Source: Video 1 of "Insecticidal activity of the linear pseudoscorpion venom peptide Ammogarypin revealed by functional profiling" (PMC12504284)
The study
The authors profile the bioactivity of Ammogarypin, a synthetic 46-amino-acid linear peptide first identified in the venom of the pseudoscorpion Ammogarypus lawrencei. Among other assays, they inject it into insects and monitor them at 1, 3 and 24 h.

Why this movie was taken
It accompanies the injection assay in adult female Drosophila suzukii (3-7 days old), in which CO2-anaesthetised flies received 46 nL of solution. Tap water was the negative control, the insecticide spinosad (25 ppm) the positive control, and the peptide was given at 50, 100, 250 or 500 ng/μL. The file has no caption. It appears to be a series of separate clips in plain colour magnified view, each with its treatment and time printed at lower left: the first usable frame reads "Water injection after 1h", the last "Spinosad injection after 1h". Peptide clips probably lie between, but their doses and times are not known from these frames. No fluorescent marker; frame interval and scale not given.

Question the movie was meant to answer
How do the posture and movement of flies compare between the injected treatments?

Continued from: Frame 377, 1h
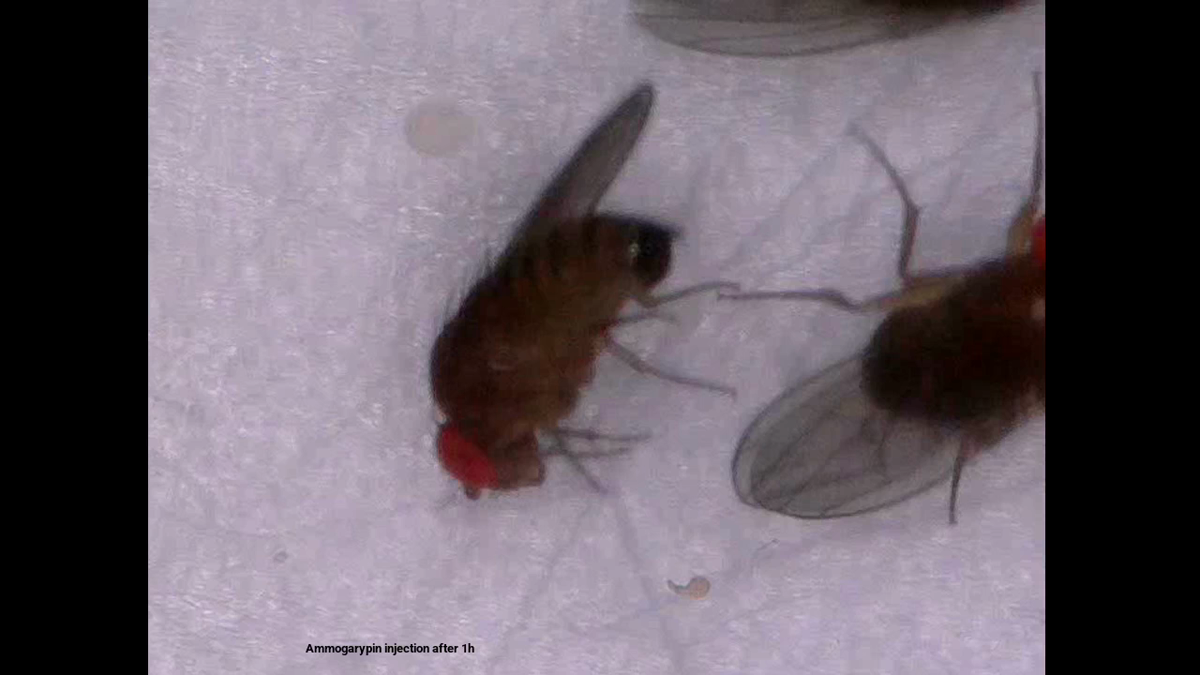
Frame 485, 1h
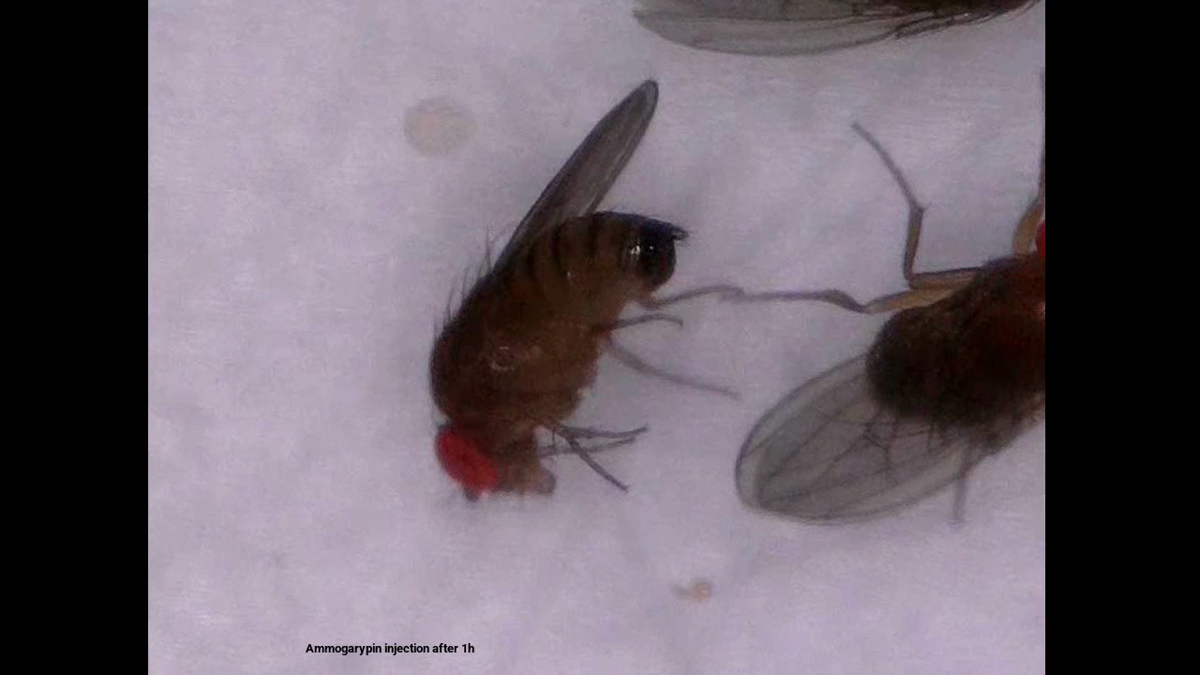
Neither Ammogarypin-injected fly makes a righting attempt, but the fully visible one moves her mouthparts and forelegs. Late in the interval her proboscis extends steadily, by about a sixth of the length of her eye, while the eye stays in place. The focus has already settled by then, so refocusing cannot explain it.

Her longest foreleg also creeps outward, away from the others, through the second half of the interval. The motion is slow and smooth and continues when the image is sharp. Sustained low motor output could move a leg this way, but so could slow elastic settling of an unloaded limb, so I would give the proboscis more weight as a sign of working muscle. Neither shows whether nerves are driving it.

The other long legs of both flies barely shift, and the lifted wing neither beats nor pushes. There is no vigorous struggling or coarse convulsion at this sampling. Weak or suppressed limb control fits, with at least some mouthpart muscle still active.

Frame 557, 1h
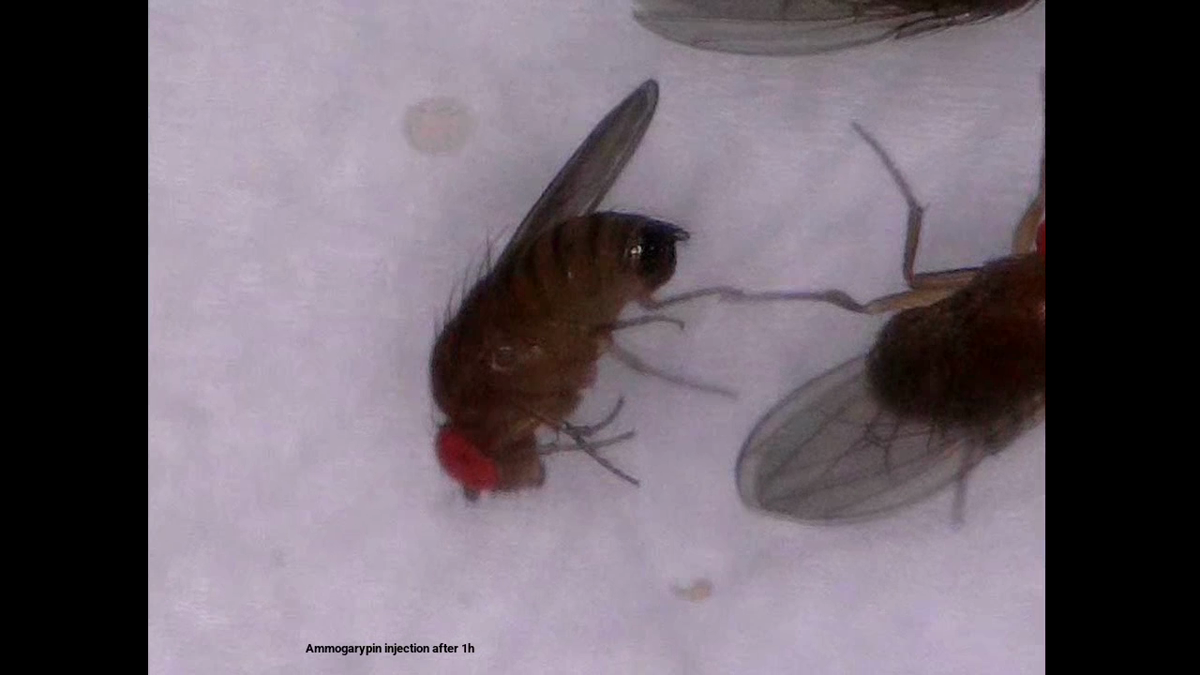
The sideways Ammogarypin-injected fly now bends a foreleg and completes a proboscis extension and withdrawal, so she is probably alive with at least some working muscle. Early in the interval her mouthparts draw back to the head over about the same span that they took to come out. The end of one foreleg then bends up toward her body, mostly in the first half, and largely holds. The longest foreleg keeps creeping outward at a nearly constant pace. Her thorax and eye stay in place and her other legs hardly shift, so this is not whole-body drift.

Foreleg motor neurons lie in the front thoracic ganglion and proboscis motor neurons in the lower brain, so some output probably persists in both. A proboscis that goes out and comes back looks like an active cycle, but directly irritated muscle could also twitch. The steady creep may be passive settling, whereas the faster bend is harder to explain that way. The bend and hold looks unlike coarse tremor, and it is too weak and local to right her. Her neighbour remains still.

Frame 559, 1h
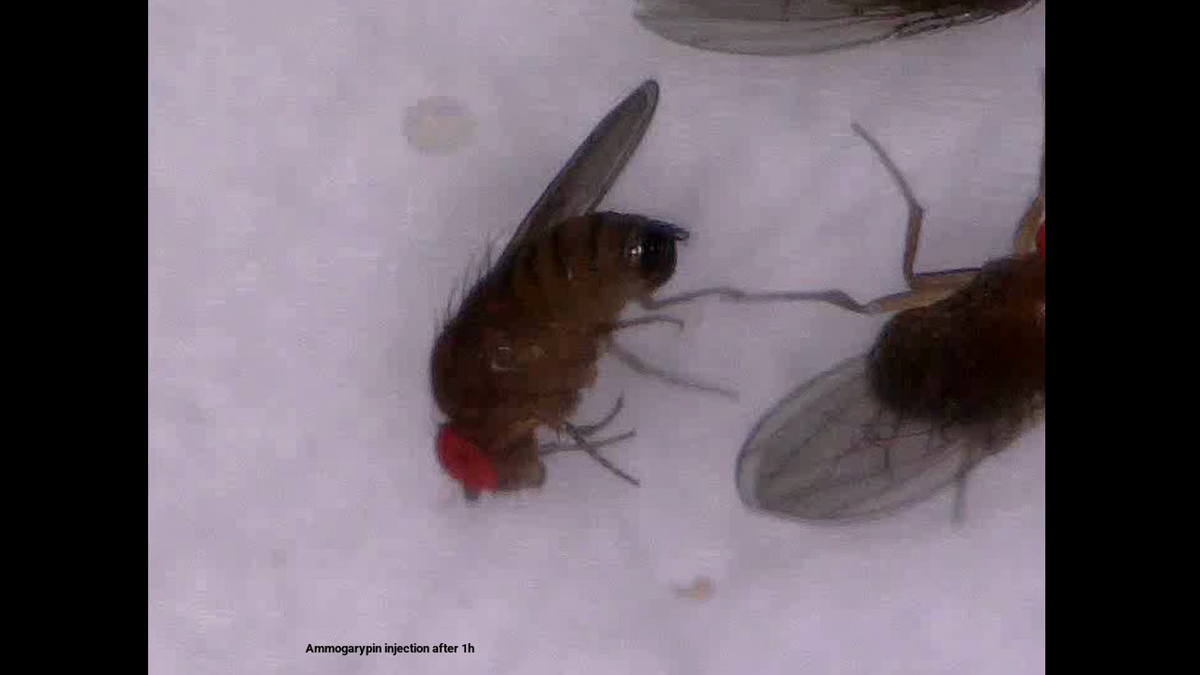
The sideways Ammogarypin-injected fly makes no further detectable movement over this very short interval. Her forelegs keep the angles they reached earlier, her mouthparts stay drawn in, and her lifted wing and the rest of her legs do not shift. The dark upper part of one foreleg fades against the thorax, but its tip stays in place, so compression is likelier than a joint movement.

So brief a hold cannot tell a true pause from the slow foreleg creep seen before. It does show no start of righting, which would need coordinated pushing by several legs or the wings. Holding a bend need not mean that flexor muscles are still active, because joint elasticity could keep an unloaded leg there.

Her neighbour also remains still. Directly irritated muscle can twitch even when nervous control has failed, so the earlier foreleg and mouthpart movements do not prove intact nerve output.

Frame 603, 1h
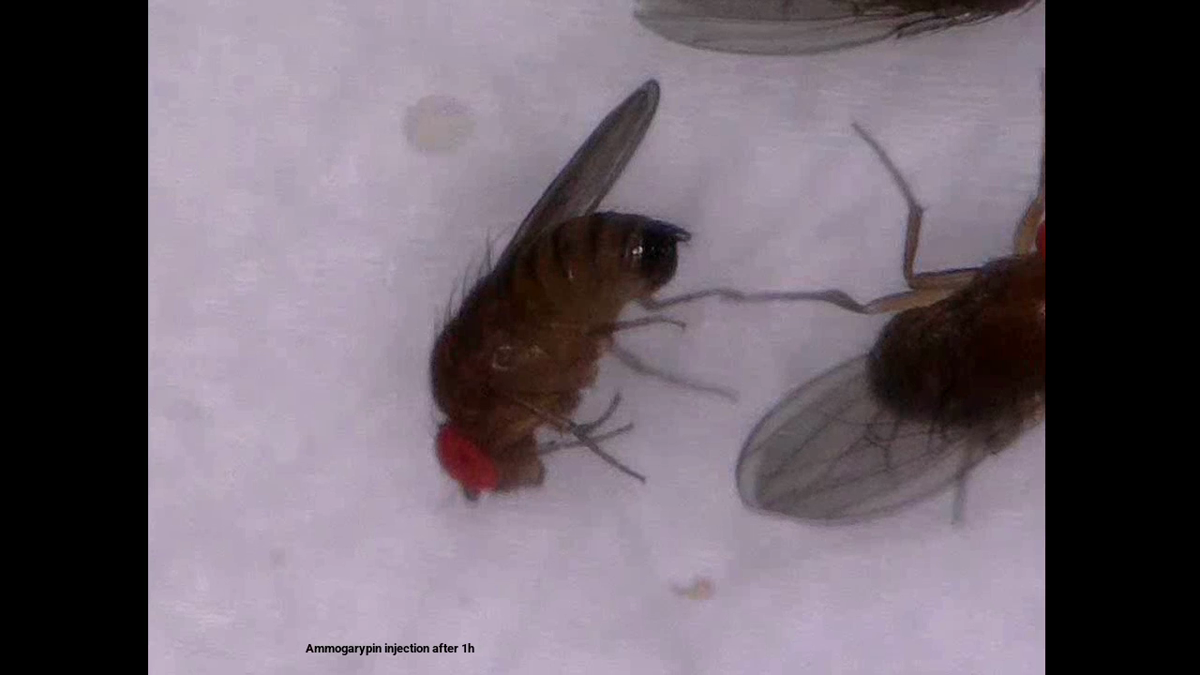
The sideways Ammogarypin-injected fly extends her proboscis a second time and draws it back, about two thirds as far as before, while her eye and thorax stay in place. The movement begins early in the interval and is over by about two thirds of the way through. Two similar out-and-back cycles in one fly make a droplet or passive recoil unlikely, so proboscis muscles are probably still being driven, most simply by motor neurons in the lower brain.

Her longest foreleg continues to swing slowly outward through the whole interval, crossing the others farther from the body, and a neighbouring foreleg tip lifts, mostly late. These smooth movements do not come in bursts. They fit weak, sustained output from the front thoracic ganglion, but slow elastic settling of unloaded legs could do the same, as could irritated muscle.

The forelegs show no rhythm and do not recruit the other legs or wings, so this resembles neither coarse tremor nor a righting attempt. Her neighbour's long legs keep their angles.

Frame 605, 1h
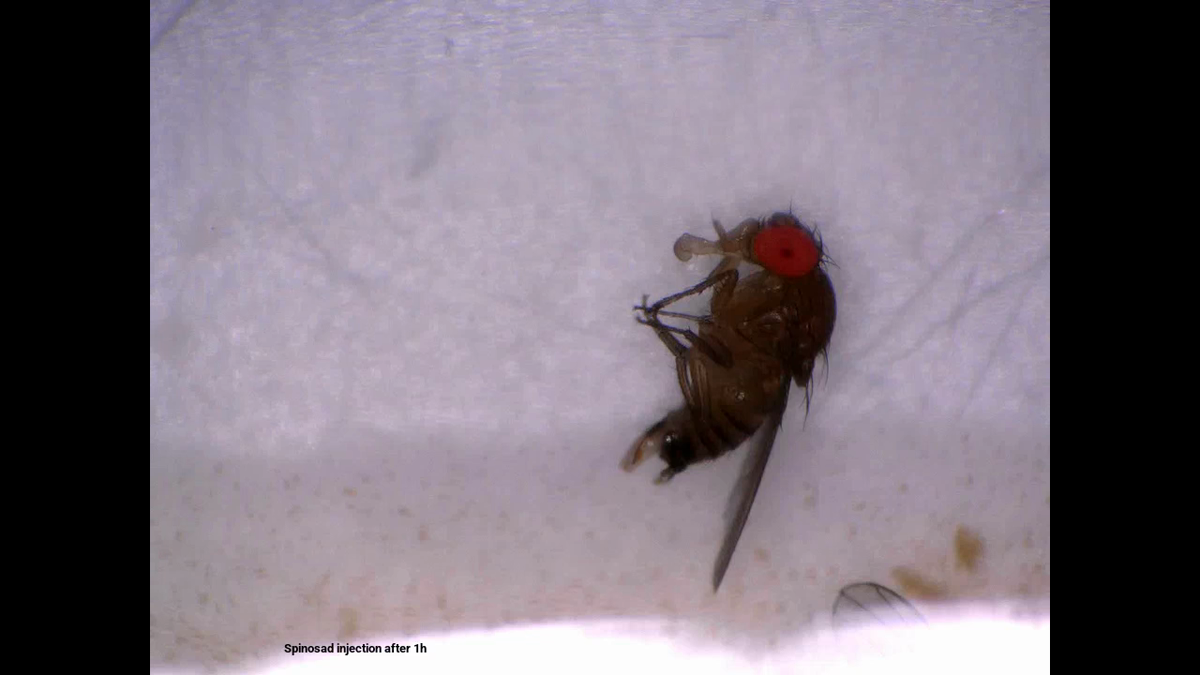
This is a new clip with a different animal. A spinosad-injected female also fails to stand at 1 h, but her posture is more strongly drawn in than that of the last peptide pair. She lies on her side with her legs folded beneath her and most visible feet converging, while her proboscis extends fully. A pale, brown-edged structure, probably her ovipositor, protrudes from the abdominal tip.

This pattern would fit excess motor drive at several levels. Spinosad binds nicotinic receptors containing the α6 subunit and is generally held to sensitise them, causing involuntary contractions, paralysis and death, although in isolated *Drosophila* neurons it reduced the cholinergic response instead (PMC8863376). Over-excited circuits could drive leg flexors, proboscis protractors and abdominal muscles. Abdominal contraction could also push the ovipositor out by raising haemolymph pressure.

One view cannot show tremor, and folded legs and an extended proboscis can also occur in dying or dead flies. Rhythmic or jerky movement would favour continuing excitation. Failed stance alone does not show that the peptide shares spinosad's target.

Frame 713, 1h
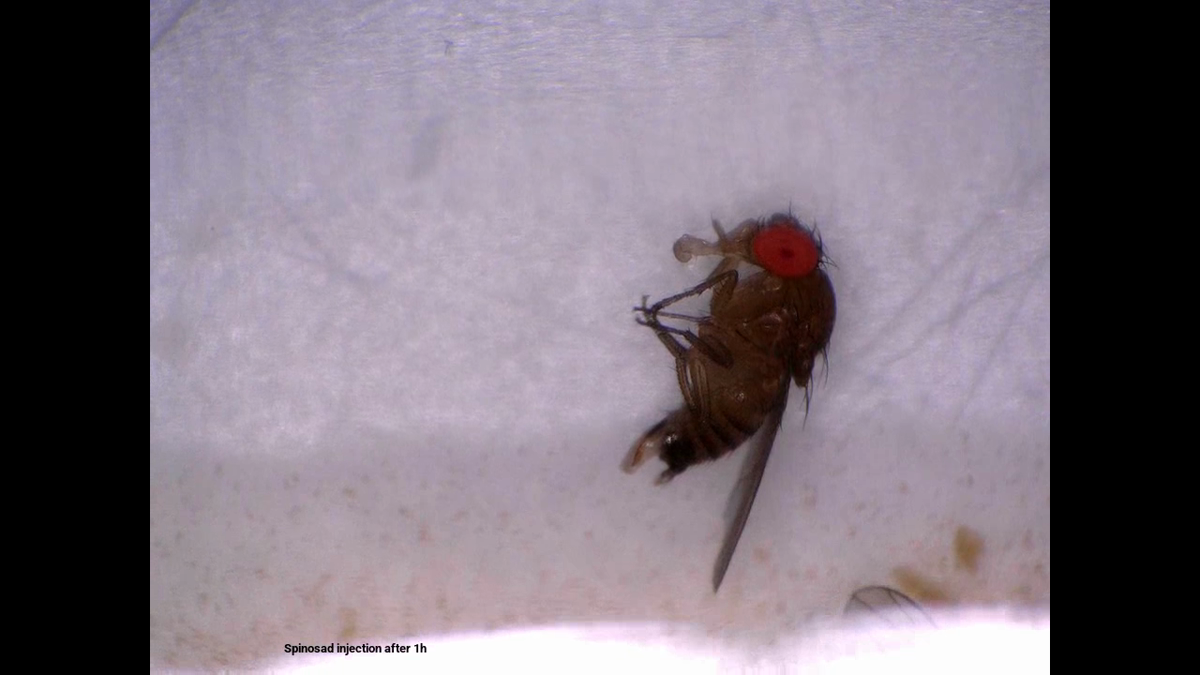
The neighbour sharing the spinosad fly's clip moves, although only its wing is visible at the edge of the overexposed area. The wing wavers unevenly, rises slightly, then lifts sharply about midway by about a third of the height of the visible female's eye, fast enough to blur, and sinks back over several frames. The stains beside it stay put, so this is not image shift. If the owner was also given spinosad, intermittent bursts in wing-hinge, leg or abdominal muscles would fit residual motor excitation. Its body is out of view, so a detached wing stirred by air cannot be excluded.

The visible spinosad-injected female shows no detectable movement: her proboscis stays extended, her converging feet and folded legs keep their angles, and her presumed ovipositor remains out. In other insects, spinosad's involuntary contractions and tremor can give way to paralysis. She may have reached that stage, but steady contraction, fine tremor between frames or death would also fit, and the drawn-in posture may only record earlier motor activity.

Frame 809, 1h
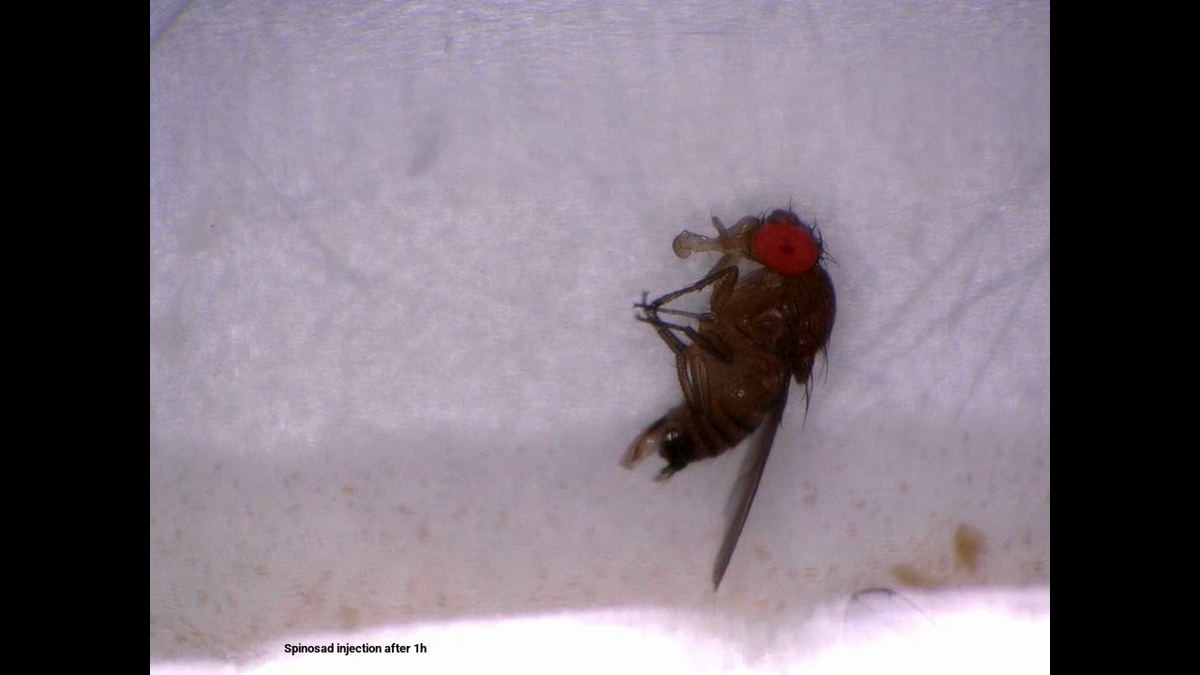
The spinosad-injected female again produces no detectable movement. Her proboscis stays extended, her folded legs keep their joint angles and converging feet, and her presumed ovipositor remains out, while the slight upward shift of her head and abdomen is too small to count as muscle action. The longer stillness weakens the case for continuing coarse tremor. Late paralysis after over-excitation still fits, but so do sustained contraction and death.

The neighbour's wing keeps twitching, but more weakly than in its earlier sharp lift. It makes several separate small rises, each followed by a fall, and ends close to where it began. Spreading glare hides more of its lower part, but the upper edge itself rises and drops while the adjacent stains hold still. Sparse motor bursts in a live fly would fit, though moving air remains possible because the body is hidden.

Across the clips, posture separates the treatments best: water-injected flies stand, whereas the clearly visible peptide- and spinosad-injected flies lie tipped over. Limb and proboscis movements appeared only in peptide-injected flies, but with so few animals and unknown doses, this cannot show that the two compounds act differently.

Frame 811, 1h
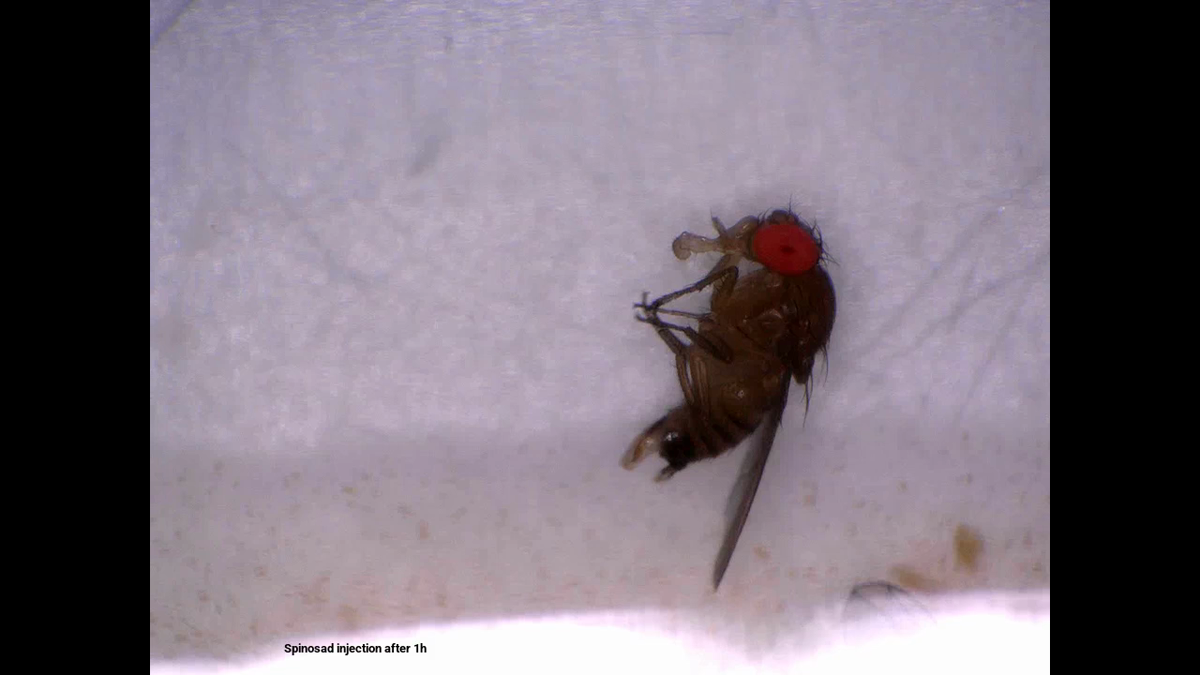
The spinosad-injected female still produces no detectable movement: her proboscis remains extended, her feet stay converged, and her wing tip and presumed ovipositor hold their places. Late paralysis after over-excitation remains compatible with this, as do sustained contraction and death.

The neighbouring wing probably shifts again, rising slightly farther out of the overexposed area while the female's wing and the nearby debris stay almost in place. The glare also recedes and exposes more of the wing, but its curved upper edge is itself displaced. If the wing belongs to a live fly, weak flight-muscle activity or a small body movement could be shifting it, perhaps as residual excitation from spinosad. One step shows no tremor rhythm, and with its owner out of view, a loose wing moved by air remains possible. Stillness in the visible female therefore cannot be taken to represent every spinosad-treated fly.

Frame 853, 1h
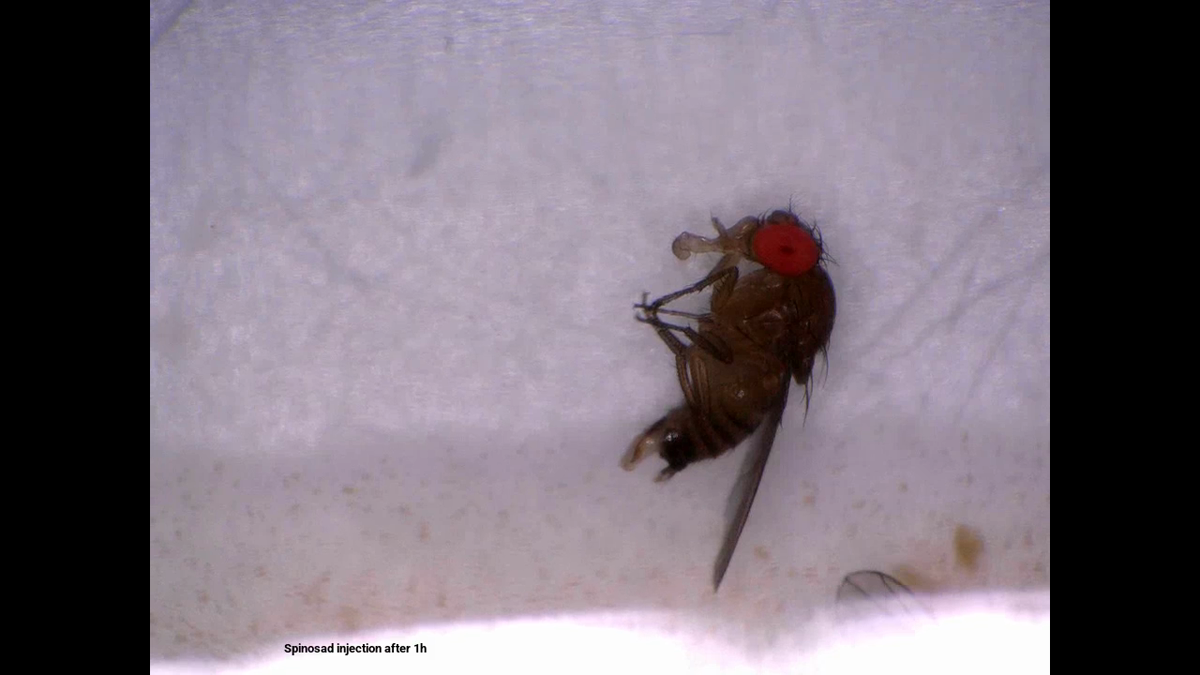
The spinosad clip's neighbour is probably still alive and moving. Its wing lifts sharply out of the glare, by more than a third of the height of the visible female's eye, stays up briefly and drops back. It then lifts again just as high near the end and is falling when the clip stops. The stains beside it and the other fly's wing hold still and the glare hardly changes, so neither image shift nor exposure explains this. These are the largest lifts in the clip.

Flight in *Drosophila* beats the wings at roughly 200 Hz, so these isolated lifts look more like wing-hinge muscle twitches, or leg or abdominal spasms rocking the body. Intermittent bursts from over-excited thoracic circuits would fit the contractions attributed to spinosad. The sampling is too coarse to call it tremor, and with the body hidden, moving air remains possible.

The visible female still moves neither legs, proboscis nor abdomen. If both received spinosad, they may be at different stages, one still excited and the other paralysed or dead.

